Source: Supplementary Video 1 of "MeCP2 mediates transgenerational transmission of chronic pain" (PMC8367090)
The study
The authors ask whether chronic nerve-injury pain in mother mice affects their offspring, and examine glutamatergic neurons in layers 2/3 of the offspring's primary somatosensory cortex (S1). Mothers had either chronic constriction injury (CCI) of the sciatic nerve or sham surgery (nerve exposed, not ligated).

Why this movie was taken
It is the control of a pair, an offspring of a sham-operated mother; the companion movie shows a CCI offspring. The file was matched by its number; no label in the two frames seen confirms the group. S1 layer 2/3 was injected with AAV-CaMKIIα-GCaMP6f, a calcium sensor expressed in glutamatergic neurons (white on black, brighter when calcium rises). Awake mice were imaged by two-photon microscopy through a cranial window about two weeks later. Single panel, one x–y plane. A 2 s, 0.1 mA shock is given at the base of the tail; its duration is said to be marked by the words "Tail shock". Acquisition was at 60 Hz; playback speed, elapsed time and scale are not given for the movie.

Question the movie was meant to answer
Does calcium signal in these S1 neurons change around a tail shock, and if so in which cells, when and by how much?

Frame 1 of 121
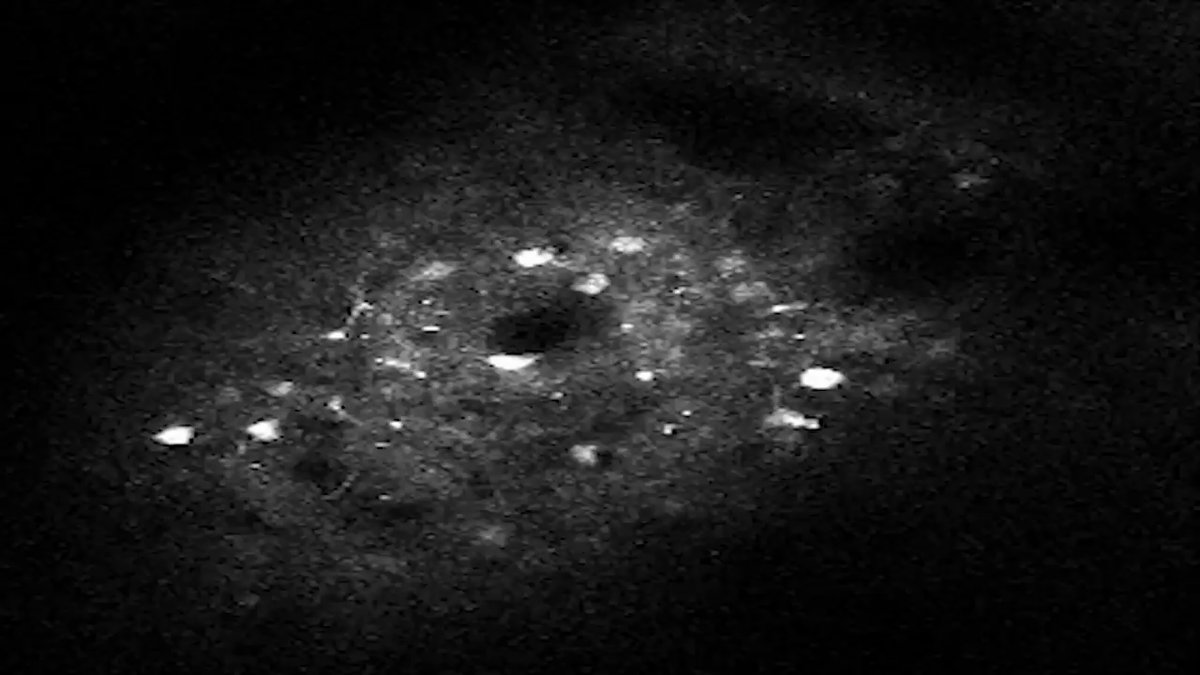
These are excitatory pyramidal neurons in layer 2/3 of an awake mouse's somatosensory cortex, and they appear to be at a pre-stimulus baseline, as no "Tail shock" label is showing. When such a neuron fires, voltage-gated channels admit calcium, which binds GCaMP6f and brightens it. From other work, the sensor rises within tens of milliseconds and decays over a few hundred, so it follows bursts better than single spikes. The shock should excite tail nociceptors and touch fibres, whose signals climb through spinal cord and thalamus to layer 4 and then to these cells; arousal and movement could also drive them.

About a dozen somata stand out, several very bright and others dim, with small puncta and short threads between them that are probably dendrites and axons cut by the plane. The haze is neuropil, the mesh of fine processes, plus out-of-focus cells. The unlabelled oval beside the brightest central cells is probably a blood vessel.

One frame cannot show whether a bright cell is firing or simply holds more sensor or resting calcium; persistently bright cells can also be overfilled and unhealthy. Quiet neurons may be hidden in the haze, since GCaMP6f is dim at low calcium. The test is each cell's change from its own baseline.

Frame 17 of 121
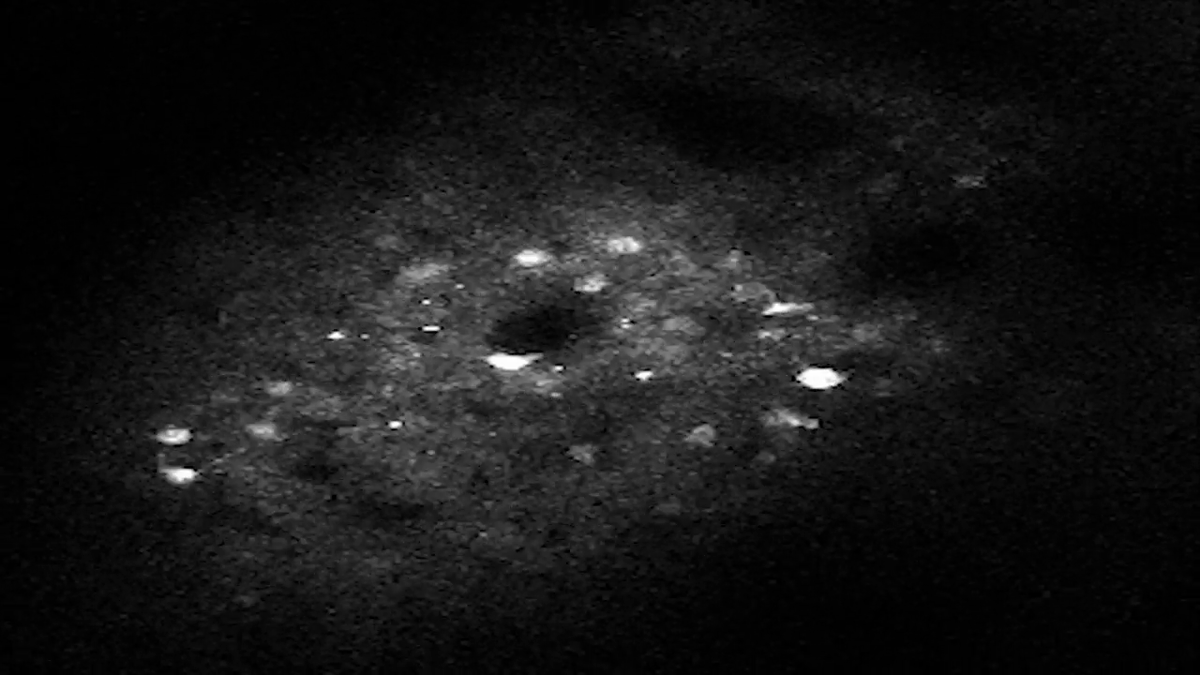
The neurons are active spontaneously and out of step, as expected in awake cortex before a stimulus: no "Tail shock" label has appeared. A patch beside the bright cell at the presumed vessel's edge brightens and then fades. A process on the far side of the field lights up along with a thin branch, perhaps because spikes spread calcium into a dendrite, and the branch then disappears. By now a cell body beside the outermost bright neuron has appeared abruptly, with a dimmer one nearer the centre, while several initially bright cells have declined, as calcium clearance after firing would produce.

Such opposite changes argue against a uniform brightness shift. A small focal shift could still explain some of the vanishing threads, although the vessel and many somata stay in place. The cell at the vessel's edge and another across the field stay bright throughout, so high resting calcium, heavy sensor expression or saturation may hide their firing.

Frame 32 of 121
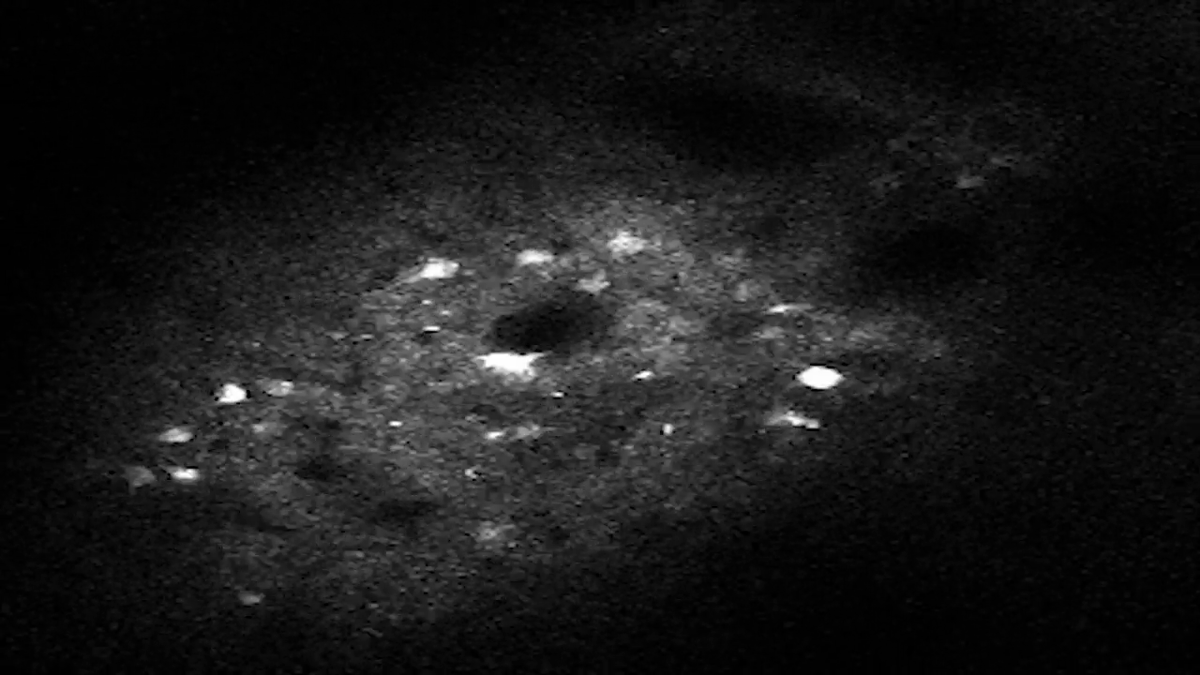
Individual pyramidal neurons keep firing in turn, with no "Tail shock" label yet, so this sparse, staggered activity still looks spontaneous. A cell just below the presumed vessel lights up first and has largely faded by the end. Close by, a thin crescent brightens and then dims: probably a soma whose cytoplasm glows around a dark nucleus, since GCaMP6f is normally kept out of the nucleus. Next, a barely visible neuron near the outer pair turns on abruptly and stays bright, while a dim cell appears beside that pair. Last, the faint soma above the vessel brightens along with a short process, consistent with spikes bringing calcium into both soma and dendrite.

These cells were dim or hidden while quiet, so silence does not mean absence. The bright area at the vessel's edge also widens, from that cell or a neighbour. A slight focal shift could explain some puncta, but not easily such one-at-a-time onsets around a stable vessel.

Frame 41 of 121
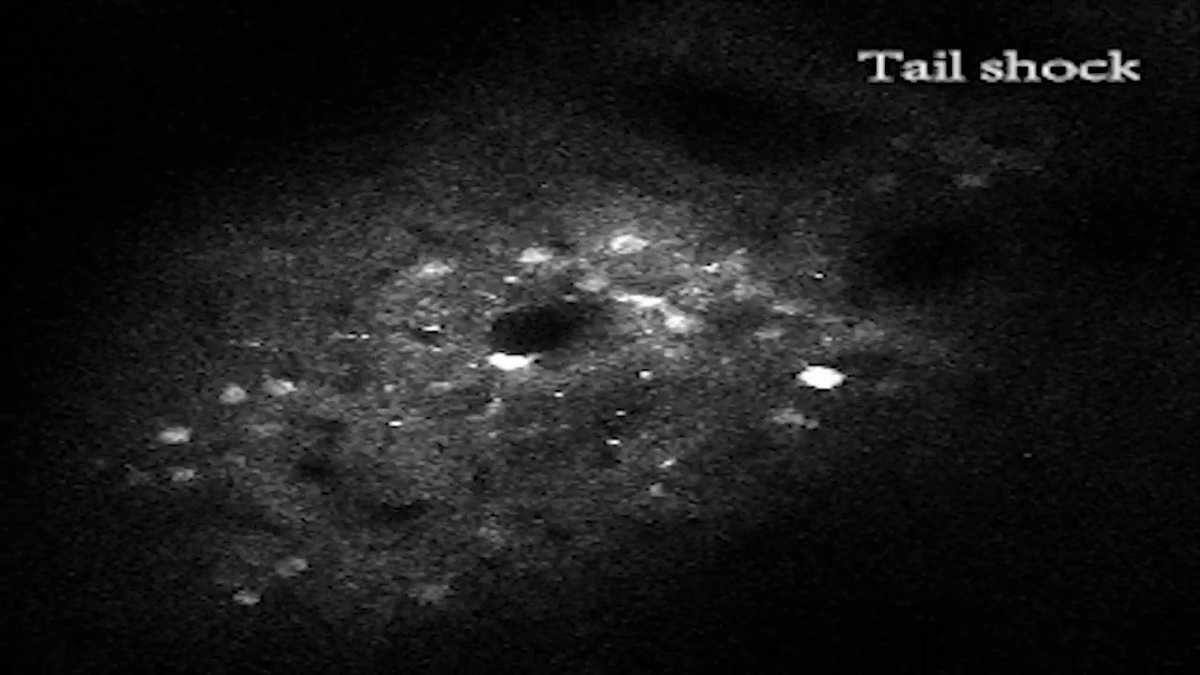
The tail shock has begun, as the label now shows, but these layer 2/3 neurons do not fire together in response: calcium rises in one local group while it falls in many other cells. The clearest gain is beside the vessel, on the side toward the far bright cell, where threads and small bodies light up a few frames after the label and strengthen. These are probably dendrites and nearby somata receiving shock-driven thalamic or local excitation, or arousal input. A few dim somata also emerge at the lower edge of the field.

The soma above the vessel, the outer pair and the cell below the far bright neuron dim, as calcium clearance after earlier firing or recruited inhibition would produce. A startle that shifts the focal plane is a serious alternative, because fine processes appear while somata fade, though the vessel barely moves. The persistently bright far cell is unchanged, so it cannot report a response if saturated.

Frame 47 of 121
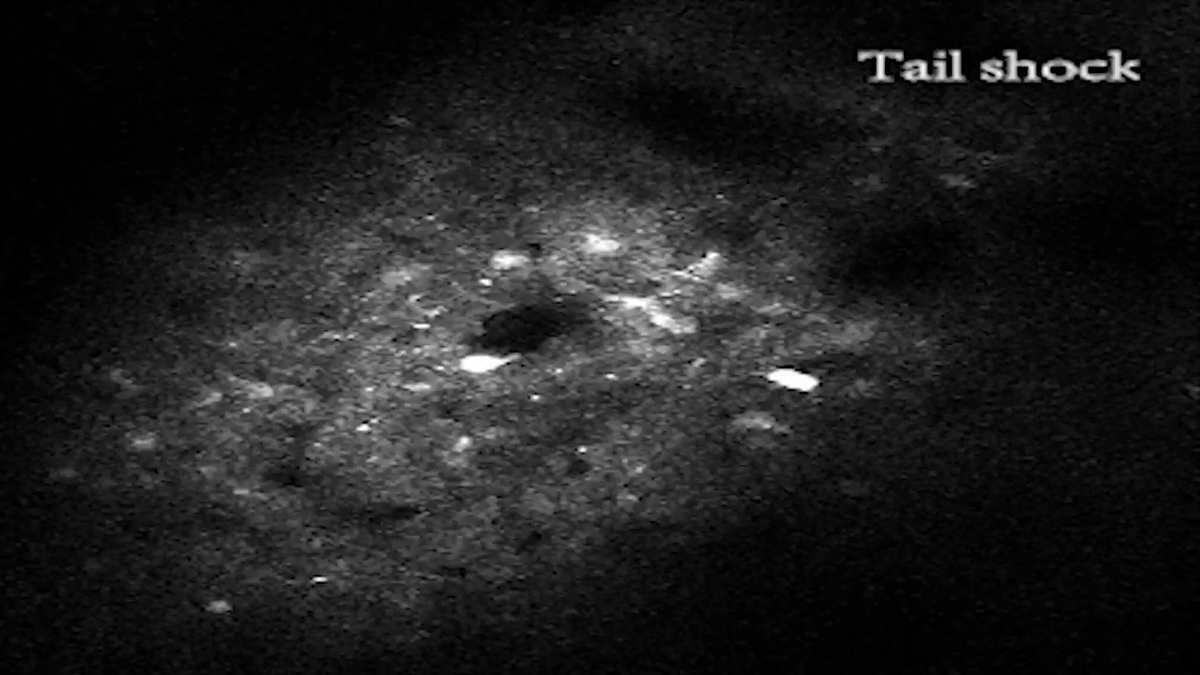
While the shock continues, calcium signal rises diffusely across the field, as the mouse probably startles or strains and moves its brain under the objective. The haze between cells, mostly neuropil, gains roughly a fifth within this interval and reaches about a third above its pre-shock level, in nearly every part of the tissue. Shock-driven or arousal-driven input to axons and dendrites could raise neuropil calcium this way, but so could a new depth.

The vessel, the bright cell at its edge, the far bright cell and the somata above the vessel all slide the same way, by about half a soma's width, and the far cell becomes slanted, as tissue moving during a line-by-line scan would. The lower part of the field slips first, just as the outer somata and those at the lower edge fade together and new fine texture appears, so they have probably left the focal plane. This weakens my earlier suggestion that calcium clearance or inhibition dimmed them.

The process beside the vessel first strengthens, then dims slightly as a separate branch beyond it lights up: perhaps dendritic calcium, perhaps a different slice of the same arbor. No clear synchronous burst of somata appears.

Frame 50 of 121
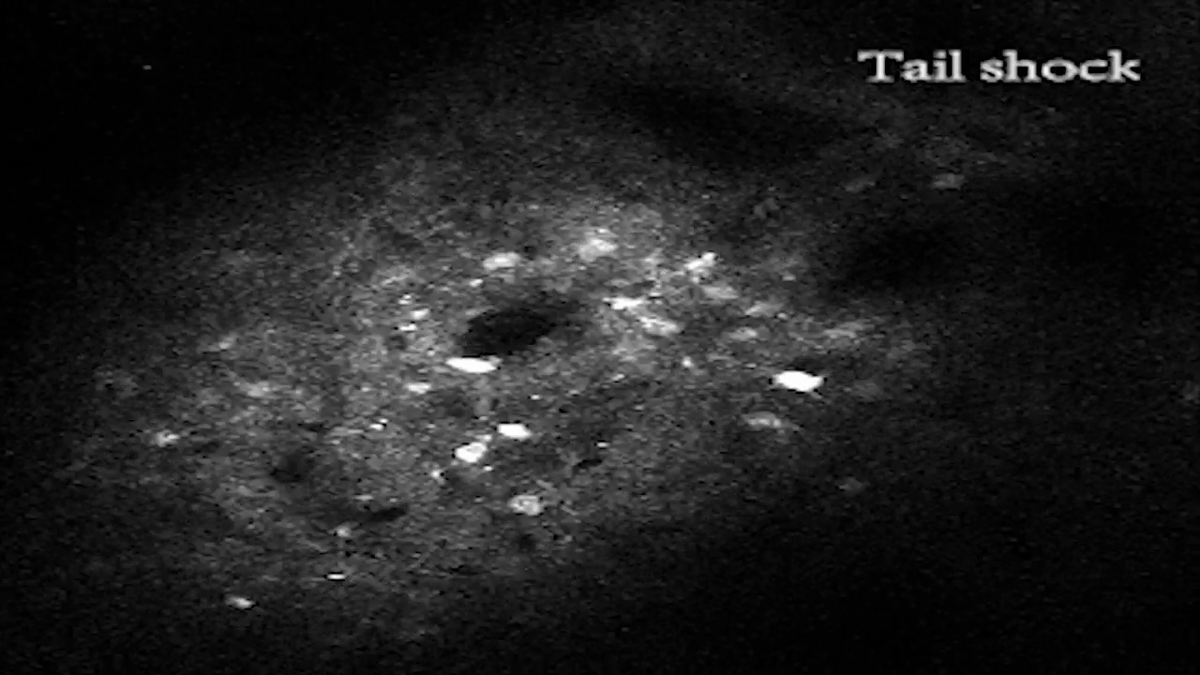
The neurons below the vessel either fire during the shock or come back into the focal plane as the brain moves. While the label stays on, three somata there become bright within a couple of frames, after no visible change just before. Two of them show a bright rim around a darker centre, as expected for cytoplasmic GCaMP6f around a nucleus, so they are probably cell bodies cut through the middle. Shock-driven spikes could brighten them this fast.

But the tissue also shifts at that same step: the vessel and its edge cell move one way while the far bright cell and the lowest cells move the other, suggesting distortion during the scan. The threads beside the vessel break into shorter pieces, and a small bright fragment already lay near one of the three cells. A new depth therefore explains much of this, and a local response remains possible. Many other somata change little, so there is still no field-wide burst.

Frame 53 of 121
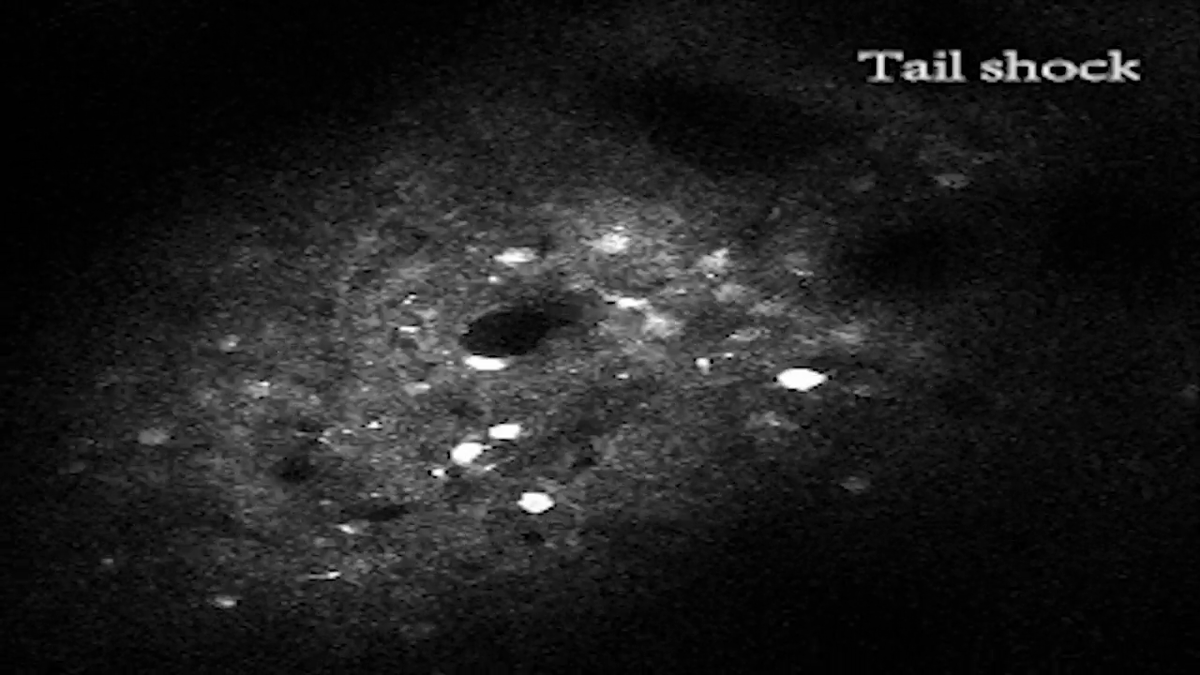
The lowest of the three neurons below the vessel probably fires strongly while the shock continues. Its soma changes from a dim rim around a darker nucleus to a solid, very bright body, and its neighbour's dark centre fills in too. A large rise in cytoplasmic calcium would do this, with glare from above and below hiding the nucleus. Moving the plane to the cell's cap would also remove the dark centre, but should shrink the outline; here the size is kept and the whole cell brightens, so calcium is the better guess.

The brain is still moving: the vessel and upper somata slide one way, the two neighbouring cells slide the other. The cell below the far bright neuron and an outer soma fade, and the haze dims slightly, so focus may contribute. All of this appears in one step after identical frames, so its speed cannot be read. Among somata the response remains confined to a few cells, although the haze stays almost 30% above its pre-shock level across most of the field.

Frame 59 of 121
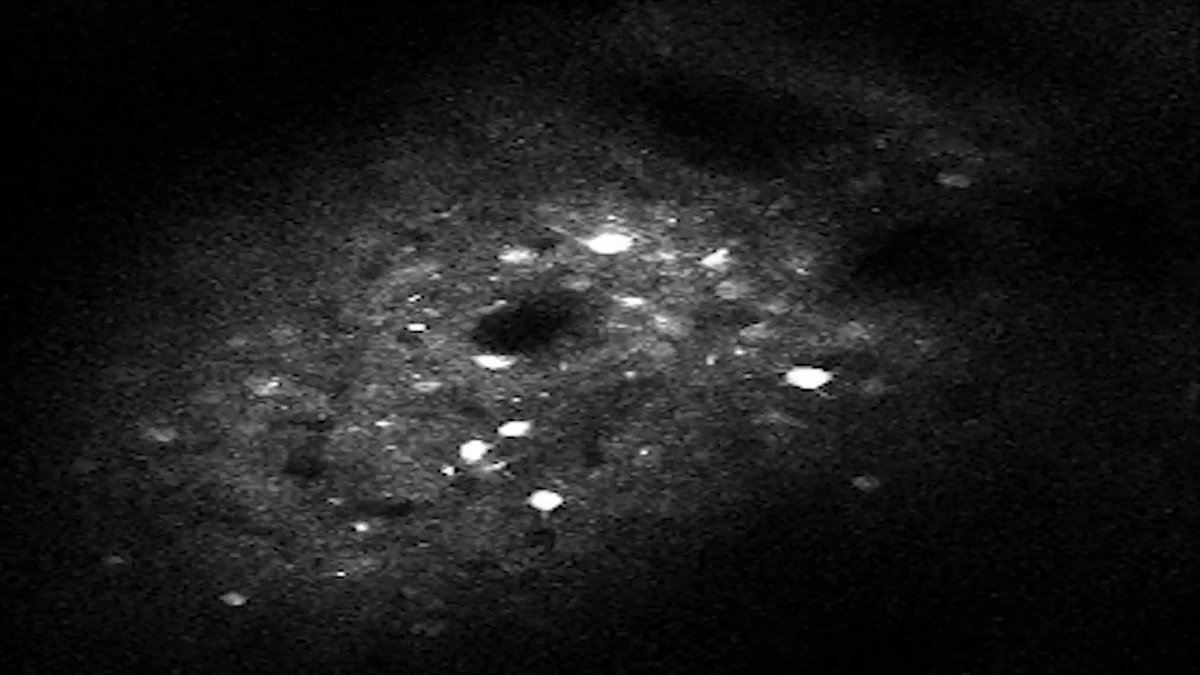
The shock label goes off, yet calcium does not fall back across the group, and the diffuse haze stays about a quarter above its pre-shock level. One neuron above the vessel, the one on the side toward the far bright cell, turns from a dim patch into a solid bright soma in the first image without the label (frame 56) and stays bright, while its neighbour above the vessel hardly changes. It could be firing late, driven by recurrent cortical excitation, arousal, movement or the end of the shock, or firing spontaneously.

The three neurons below the vessel also remain bright. Only two new images have passed since frame 53, about 0.6 s if the label truly spans 2 s. That is short enough for a strong burst to be still clearing, especially where the display is saturated; repeated firing or high resting calcium are also possible.

The tissue slides part of the way back and the scan distortion eases, so the movement is subsiding. The vessel's outline still broadens and softens and the threads beside it dim or break up, so some change of depth may remain.

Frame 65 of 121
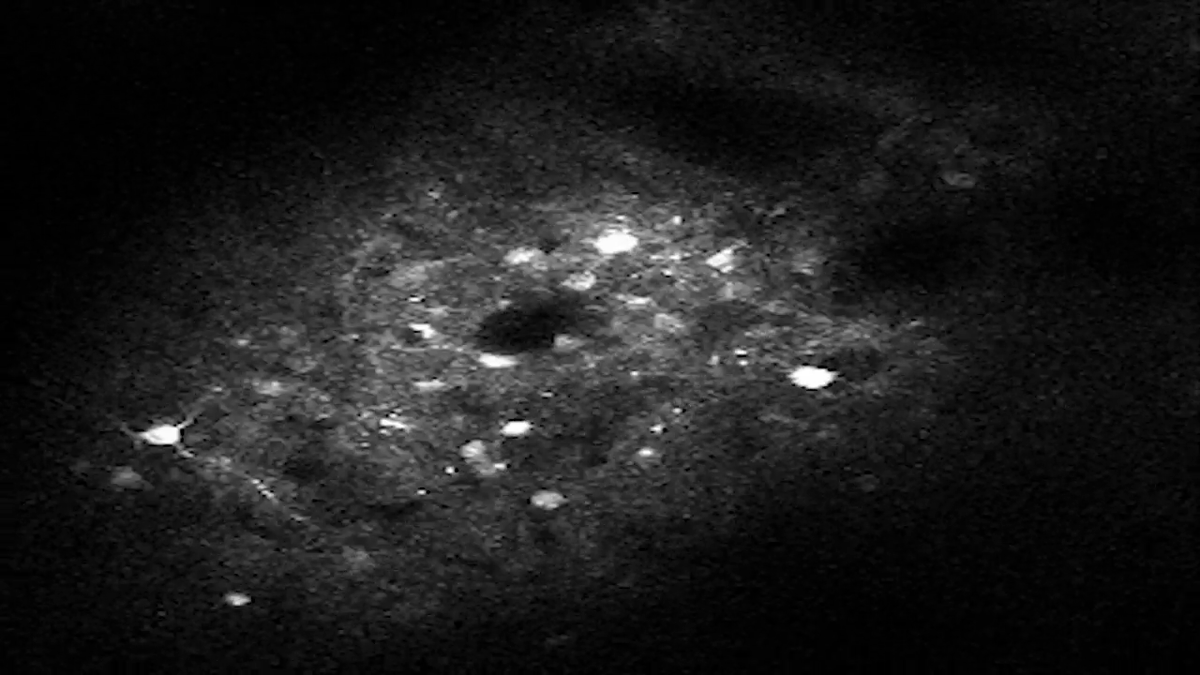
With the shock over, one neuron in the outer group probably fires a strong late burst. Its soma, among the brightest at the start of the movie but faint by the end of the shock, brightens abruptly in the last step, together with several short dendrites and a long, beaded one. Spikes travelling back into the dendrites would open calcium channels along them and light up soma and branches together. A beaded segment beside it was faintly visible one step earlier, so a plane now aligned with its arbor may help, but focus alone less easily explains so large a gain in a soma already in view. The trigger could be arousal, movement, recurrent input or chance. A soma between the vessel and the brightest upper cell begins to brighten in the same step.

Meanwhile two of the three neurons below the vessel dim, while the third stays bright. The lowest keeps its outline as it loses signal, which fits calcium clearance and supports my guess that it had fired during the shock. Dim somata also emerge at the vessel's edge, so depth may still be changing a little. Activity in somata remains cell-specific rather than group-wide.

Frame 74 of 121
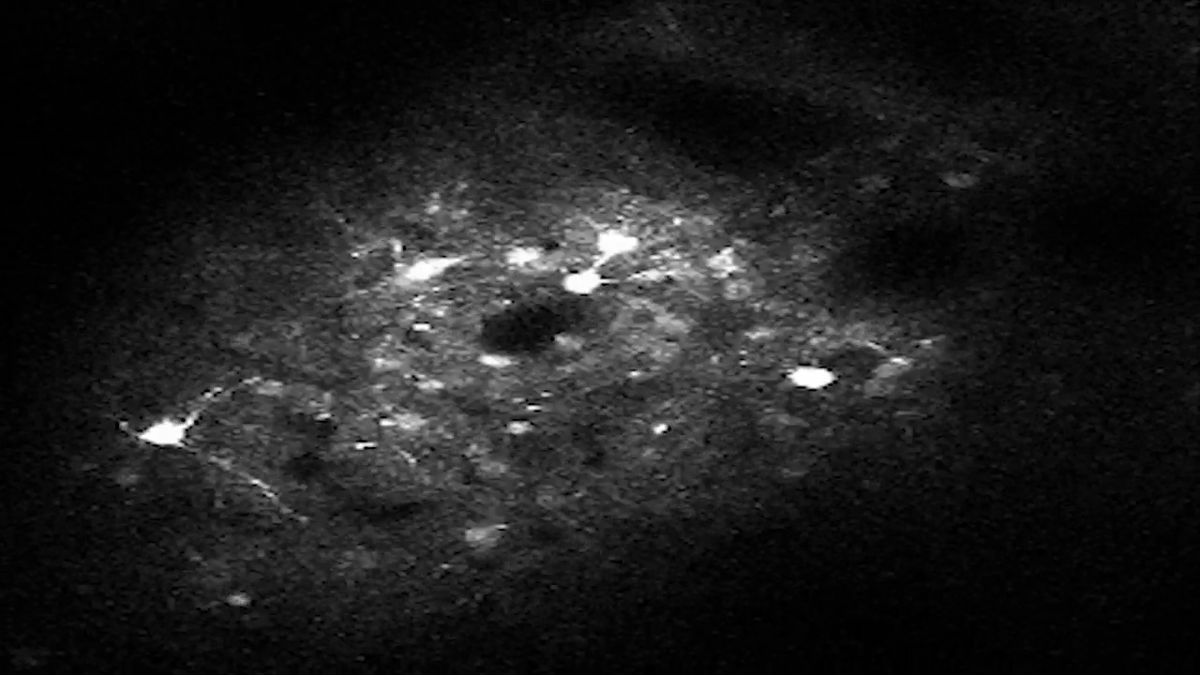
Two pyramidal neurons above the vessel probably fire in turn after the shock, while the group below goes quiet. The first, between the vessel and the brightest upper soma, climbs over several steps to solid bright, and its dendrites light up with it. One thread reaches the brightest soma, but it could be a dendrite of either cell and does not prove a synapse. On the outer-group side, dendrite-like branches appear first and their soma turns solid only in the last step. Synaptic input raising dendritic calcium before spiking would give that order, but so would a plane drifting from arbor to cell body. A branched process beyond the far bright cell also lights up.

The earlier bursting outer neuron stays bright along its dendrites, so it may be firing repeatedly. All three neurons below the vessel lose signal; the one nearest the vessel is dim but still present. The lowest fades smoothly, its excess signal halving in one to two new images, about 0.4 s if the label spans 2 s. GCaMP6f after a short burst falls by half in roughly 0.3 s in hippocampal dendrites (PMC5138832), so calcium clearance is the better reading. The vessel's outline softens, so focus may contribute. Late recruitment could reflect arousal, recurrent excitation or spontaneous firing; it remains cell by cell.

